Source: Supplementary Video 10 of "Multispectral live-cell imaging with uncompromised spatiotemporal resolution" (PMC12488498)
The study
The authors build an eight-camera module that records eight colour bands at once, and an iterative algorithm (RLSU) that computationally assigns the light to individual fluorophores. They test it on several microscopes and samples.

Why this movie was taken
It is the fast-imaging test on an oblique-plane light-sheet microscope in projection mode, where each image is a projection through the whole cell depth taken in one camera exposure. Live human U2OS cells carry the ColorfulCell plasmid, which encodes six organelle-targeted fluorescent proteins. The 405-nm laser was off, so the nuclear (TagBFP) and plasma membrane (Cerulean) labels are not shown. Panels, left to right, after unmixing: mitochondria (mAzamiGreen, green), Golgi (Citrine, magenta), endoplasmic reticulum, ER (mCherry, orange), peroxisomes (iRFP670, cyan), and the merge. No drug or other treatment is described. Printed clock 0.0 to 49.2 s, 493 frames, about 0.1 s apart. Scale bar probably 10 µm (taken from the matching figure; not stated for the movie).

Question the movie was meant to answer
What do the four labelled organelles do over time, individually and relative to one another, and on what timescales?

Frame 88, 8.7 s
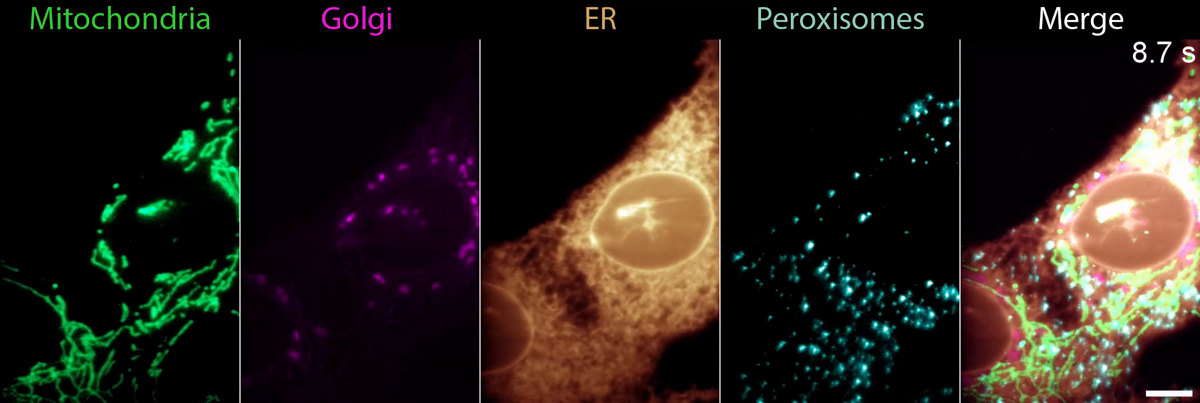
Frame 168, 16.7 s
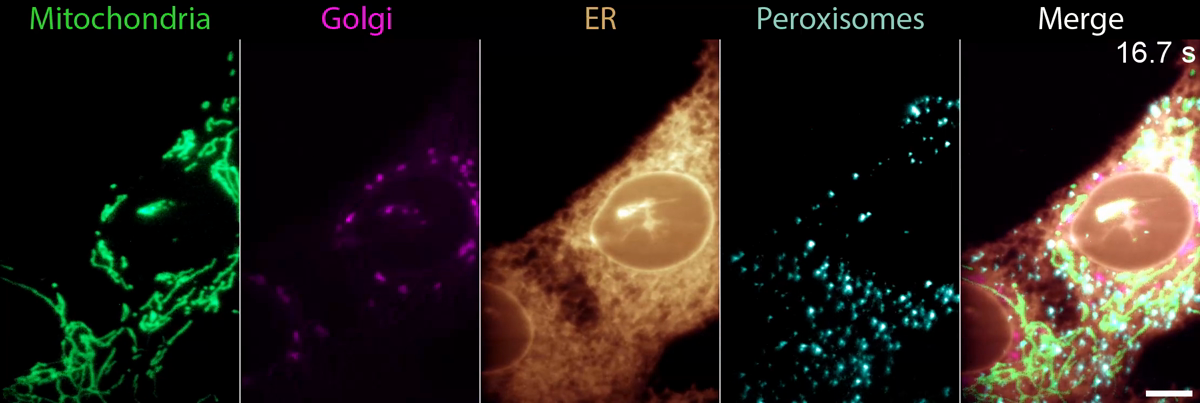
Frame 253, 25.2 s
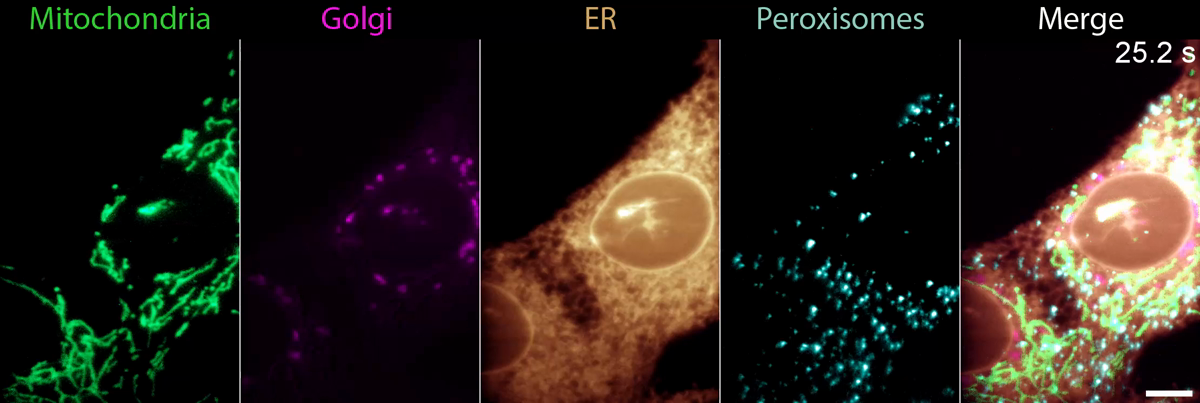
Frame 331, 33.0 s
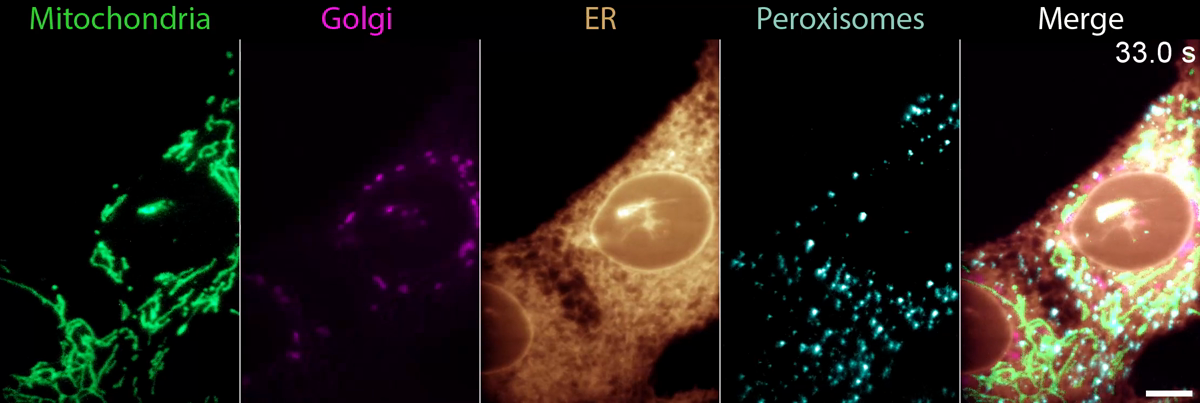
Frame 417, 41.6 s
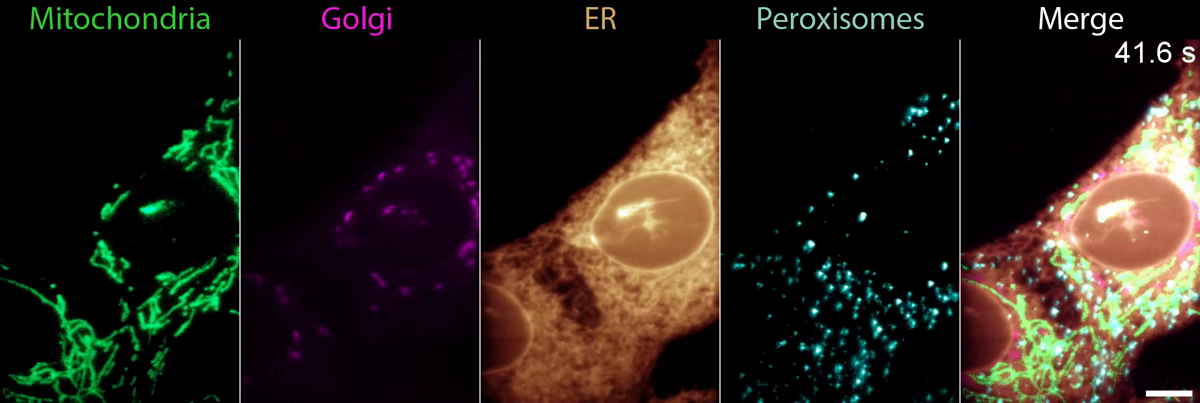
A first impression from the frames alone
Fast approach and lasting apposition of two peroxisome-marked bodies within an otherwise static compartment. Frames, measured in the notes: a small body crosses about 0.7 µm in under half a second at 27.2–27.4 s and then stays against the larger one, while ER and mitochondrial signal there keeps its form and the isolated neighbouring bodies barely move. Inference: the compartment permits fast motion, so immobility of its other contents cannot be explained simply by lack of room. A motor, release of a tether, or capture by the larger body could act. If it is a true fold, this would suggest active transport inside a nuclear invagination.

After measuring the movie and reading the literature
One peroxisome snaps against another over the nucleus
In one live human cell, a small peroxisome-marked spot lying over or in a fold of the nucleus sat about 1.5 micrometres from a larger one for 27 seconds, then moved up against it in half a second and stayed there, a real step but of a size that cytoplasmic peroxisomes in the same movie also make.

Peroxisomes in human cells mostly jiggle near their ER tethers and now and then make a quick run. The question was whether one such event, inside the outline of a nucleus, is real and shows active transport in a nuclear fold. The deciding tests for the second part (depth, lamin, microtubules, nocodazole, raw band) cannot be run on this movie.

The event is real, once. A small peroxisome-marked body stayed 1.50 ± 0.09 µm from a larger one for 27 s. From frame 272 it closed from 1.41 to 0.65 µm in four frames, about 1.9 µm/s, and stayed apposed until the end. Its earlier wander over half a second was about 0.06 µm. It passes through intermediate positions with roughly steady signal, so this is movement. The codec refresh comes after most of it. Neighbouring mitochondria, Golgi and ER shift by 0.03 µm or less, though mitochondrial and ER pixel change is slightly above control. Both bodies saturate the display, so contact, docking and fusion cannot be told apart.

The surroundings are quiet. About four objects in the nuclear outline (six track fragments) have smaller median steps than all 142 long cytoplasmic tracks, including 66 bright ones. That supports the reader's 'static compartment' for these objects in one nucleus. That one of them could move shows only that this body had room in this direction.

The size of the step is ordinary. Straight, continuous steps above 0.6 µm in 0.4 s occur in 28 of 142 cytoplasmic tracks, about one per 160 track-seconds or more. One event in roughly 200 object-seconds over the nucleus is in that range, and one event cannot set a rate. A cytoplasmic pair also becomes one spot at about frame 233.

The cause is open. A motor run or tether release fits. A stretched, dumbbell-like peroxisome is less likely: the signal between the bodies matches simple overlap of their blurred edges. The place is also open. The bright branched ER with other organelles inside the rim looks like a groove or invagination, but each image sums the full depth.

The source paper shows similar peroxisome events below this nucleus (Fig. 5e), not this pair. Microtubule-driven peroxisome runs are known, as are peroxisome contacts and cytoskeleton and late endosomes in nuclear invaginations. Four searches found no peroxisome motion in such a fold. Other movies are too slow to test it. Verdict: a genuine single event of a common kind, in a possibly new setting; active transport in a nuclear fold is unproven.

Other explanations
1. Elastic shortening of one stretched, dumbbell-like peroxisome, about 12%. For: steady separation; quickly retracting protrusions are published; a positive residual near the gap. Against: in the valley test the observed signal equals the overlap expected from the two bodies' far sides, 140 vs 133, 84 vs 86, 54 vs 66, 89 vs 89 and 81 vs 92, so no link is detected. A tubule too dim to see remains possible.
2. Random approach, about 5%. For: MSD grows with lag. Against: a step about 12 times the earlier half-second rms.
3. Fusion, under 5%, as the outcome of the step. For: one outline afterwards. Against: off-centre lobe remains; peroxisome contacts without content exchange are known (secondary citation). Unresolved here.
4. Unmixing, brightness or codec switch, about 3%. Against: intermediate centroids, steady signal, timing before the refresh frame.
5. Shift of the fold or nucleus, about 2%. For: slightly raised pixel change in mitochondria and ER panels. Against: their registered shifts are 0.03 µm or less.
Location is a separate question: pair above or below an unfolded nucleus, about 35%. Projection discards depth.

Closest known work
Nearest: PMC5888202 (opened, MIRO1 and peroxisomes). Same: fast microtubule-dependent peroxisome motion (speeds above 0.24 µm/s, 5.2% of control COS-7 peroxisomes), restraint by ER contacts, transient peroxisome interactions, quickly retracting protrusions. Different: not in or over a nuclear fold.
PMC12488498 (opened, source): same movie, subsecond peroxisome events in cytoplasm; this pair is not analysed.
PMC7344225 (opened, review): cites Bonekamp 2012 for transient and long-term peroxisome contacts without exchange; original not opened.
PMC9243388 (opened, review): nuclear invaginations with a cytoplasmic core, often with microtubules; late endosomes enter them. No peroxisome result in the passages read.
PMC5362417 (abstract only): Rab7 late endosomes in nuclear envelope invaginations.
Searches 24, 33, 36 and 37 gave no report of peroxisome motion in a nuclear fold. What is left as new is only the possible setting, from 1 event.

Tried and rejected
Codec or repeated-frame artefact. Brightness switch. Local drift. Visible bridge between the bodies: the valley matches plain overlap. Low mobility in the outline as a brightness effect: 66 of 66 bright outside tracks still move more. The step being unusual in size: rejected, 28 of 142 cytoplasmic tracks have one. An earlier count of 45 of 142 included linking swaps. The first fit script failed for memory and was redone.

